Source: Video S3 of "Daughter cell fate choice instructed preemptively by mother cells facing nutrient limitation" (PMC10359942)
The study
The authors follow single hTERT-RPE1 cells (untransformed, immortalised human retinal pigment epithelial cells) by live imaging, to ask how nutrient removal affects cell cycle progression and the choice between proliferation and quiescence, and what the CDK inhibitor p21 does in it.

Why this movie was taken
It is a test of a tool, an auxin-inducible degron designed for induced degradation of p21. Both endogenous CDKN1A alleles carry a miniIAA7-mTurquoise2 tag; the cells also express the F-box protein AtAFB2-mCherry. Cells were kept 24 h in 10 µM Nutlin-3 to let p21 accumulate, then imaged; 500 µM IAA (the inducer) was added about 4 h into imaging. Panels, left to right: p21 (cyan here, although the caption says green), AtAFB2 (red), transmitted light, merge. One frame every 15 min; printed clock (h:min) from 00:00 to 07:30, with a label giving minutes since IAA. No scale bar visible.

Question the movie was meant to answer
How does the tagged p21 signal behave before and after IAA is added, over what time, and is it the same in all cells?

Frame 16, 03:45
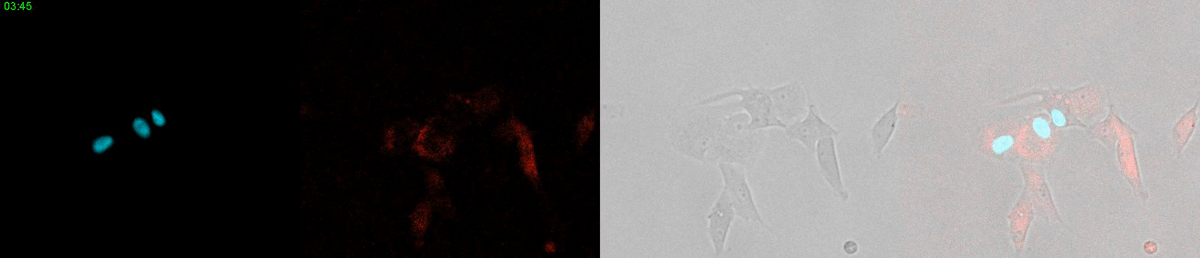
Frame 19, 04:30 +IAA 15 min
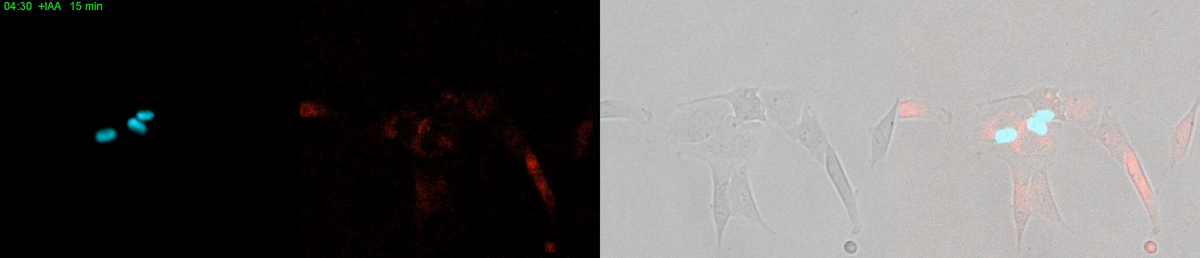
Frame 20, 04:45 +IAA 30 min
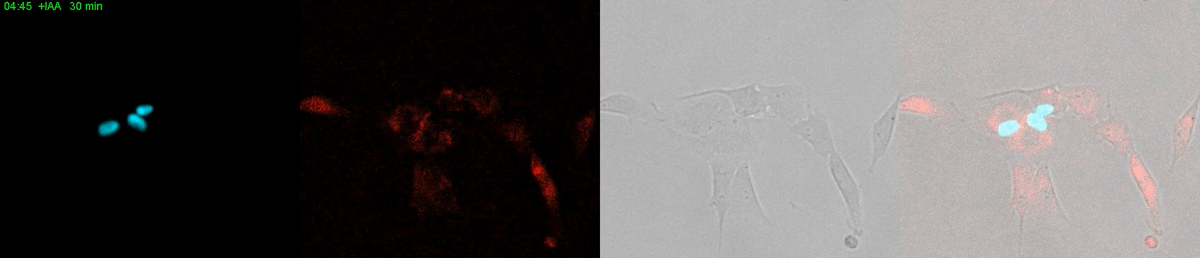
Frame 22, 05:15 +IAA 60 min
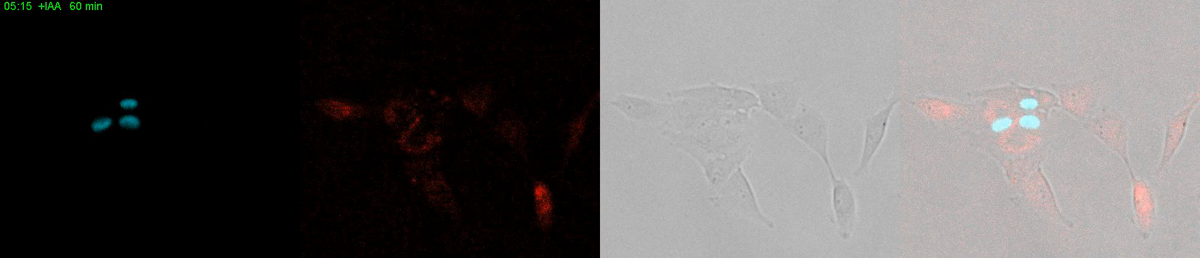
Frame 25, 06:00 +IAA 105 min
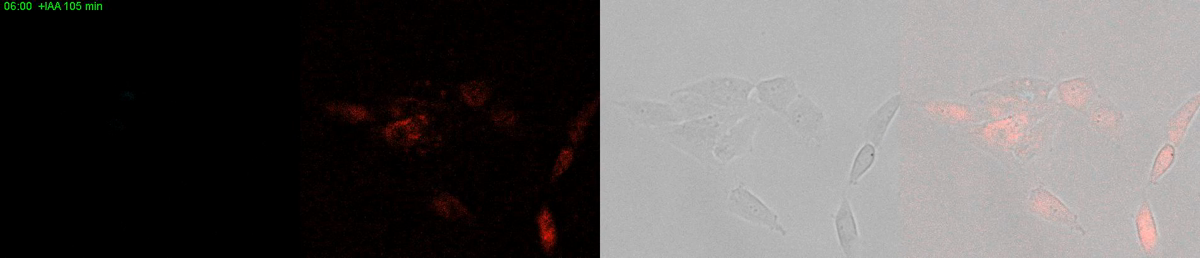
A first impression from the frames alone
IAA may have reached the cells later than the label says, making the 45 min lag an overestimate. Seen: at 04:45 (labelled +30 min) the transmitted-light background darkens, the AtAFB2-channel haze rises, and both largely persist. The p21 nuclei and the stationary round body also seem to shift a few pixels together, though I judge this only from contact sheets. Nothing comparable is obvious at the labelled 0 min frame. Inference: the dish may have been disturbed, refilled or mixed between 04:30 and 04:45. If IAA became effective then, p21 loss began within about 15-30 min, and the degron is faster than the labels suggest. Alternatives are delayed mixing, refocusing or evaporation.

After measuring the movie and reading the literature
Drug may have arrived later than labelled
In this one movie the image background and the dish position jump together between the frames labelled 15 and 30 minutes after the inducer was added, so the dish may have been handled then and the delay read off the labels may be 15 to 30 minutes too long, but no timing record was available to test this.

The test that would settle this, frame timestamps with an addition log or an untreated well, cannot be run from the published files. What follows rests on one event in one movie with three p21-positive nuclei.

The movie asks how fast tagged p21 disappears after auxin (IAA). On the printed clock 3 of 3 nuclei hold their signal through +30 min, begin to lose it by +45 and fall below 90% at +60; almost nothing is left at +105. The first reader suspected a misplaced zero.

The physical event is real. Between labels +15 and +30 the transmitted background falls from 190 to 182 and stays there, 29 times the scatter of other steps, while red background nearly doubles and cyan rises weakly. The field moves about five pixels: 4 of 6 patches agree, the two exceptions being cells already moving, and 3 of 3 nuclei move up. Nothing similar happens at labelled zero. A further, smaller shift follows one frame later, so this may not be one clean event.

What caused it is inference. Adding or mixing liquid by hand is the simplest single cause of lower transmission, higher fluorescence background and a nudged plate; I give 0.55 that this was the IAA reaching the well. Later mixing after a correctly labelled addition, or an instrument reset, remain open.

The paper's figures pull both ways. In Figure S8 most visible p21 traces peak about one frame after the marked IAA line (by eye, uncounted), which matches the movie if its zero is moved one frame. But the paper gives 12.5, 15 and about 15.25 h for IAA in related panels, so that line is a weak clock. The single Western shows little loss at 0.5 h and partial loss at 1 h, which suits the printed labels too. A 5% p21 rise at +15 precedes the step, and exponential fits put the onset even later, at 40-52 min.

So: the disturbance is confirmed, a late IAA arrival is plausible, and a faster degron is not shown; the lag from the disturbance could be anything from about 4 to 37 min. The nearest work opened, PMC8599953, reports the same degron system acting within 30-120 min on other proteins, compatible with either clock. The paper's 'undetectable within 2 h' is unaffected. What is left as new is a caution not to take lags from this movie's labels; no biology follows.

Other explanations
1. IAA added at label 0, 04:45 event is later mixing, top-up or plate re-seating: 0.28. For: Western, 5% rise at label +15. Against: no trace of handling at label 0. Untested: log.
2. Instrument event (lamp, condenser, stage) unrelated to IAA: 0.13. For: transmitted change only 4%; a second shift at 20->21. Against: transmission falls while red background rises, plus translation. Untested: a neighbouring untreated well.
3. Evaporation, bleaching or slow drift: <0.02. Flat before and after one step.
4. Cell motion or encoding artefact taken for a shift: <0.02. Round body plus 3 other patches move alike, 3 of 3 nuclei move up, and the backgrounds step.
5. p21 loss caused by defocus: rejected. Focus score barely changes and 3 of 3 nuclei fade over several frames.

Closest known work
Nearest: PMC8599953 (opened). Same AtAFB2/miniIAA7 system on Rad21/Smc2 in mESC and HAP1: Rad21 'significantly diminished after 30 min', main change within 30-120 min. Same: timescale of loss, which fits either clock. Differs: other proteins and cells; no question of mis-set addition time in the parts read.
PMC10359942 (source, opened): the same p21 degron and its decay; no discussion of the step.
PMC10082838 (opened in passages): meniscus acts as a lens in multiwell phase contrast; related optics, not reagent addition.
PMC5472168 (abstract only): temporal background drift biases quantification; general.
Left as new: only a timing caveat for this one movie.

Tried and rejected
- Lag-plus-exponential fits: lag 40-52 min on the label clock, apparent half-life 13-24 min depending on clipping offset and start level, residuals 3-7% of plateau; no half-life claimed. These longer lags go against a very fast degron.
- Reading the p21 rise at frames 19-20 as biology: the total exceeds trend by 5% and 14%, but per nucleus it is uneven (frame 20: 1.27, 1.13, 1.12), two nuclei touch, and cyan background steps; no claim.
- Other movies as controls: unsuitable.
- Counting Fig S8 traces and densitometry of the blot: not done; traces overlap, strong bands look saturated, and figures were not available to scripts.
- My earlier probability of 0.65 lowered to 0.55 after finding the paper's inconsistent IAA times and the repeated shift at 20->21.

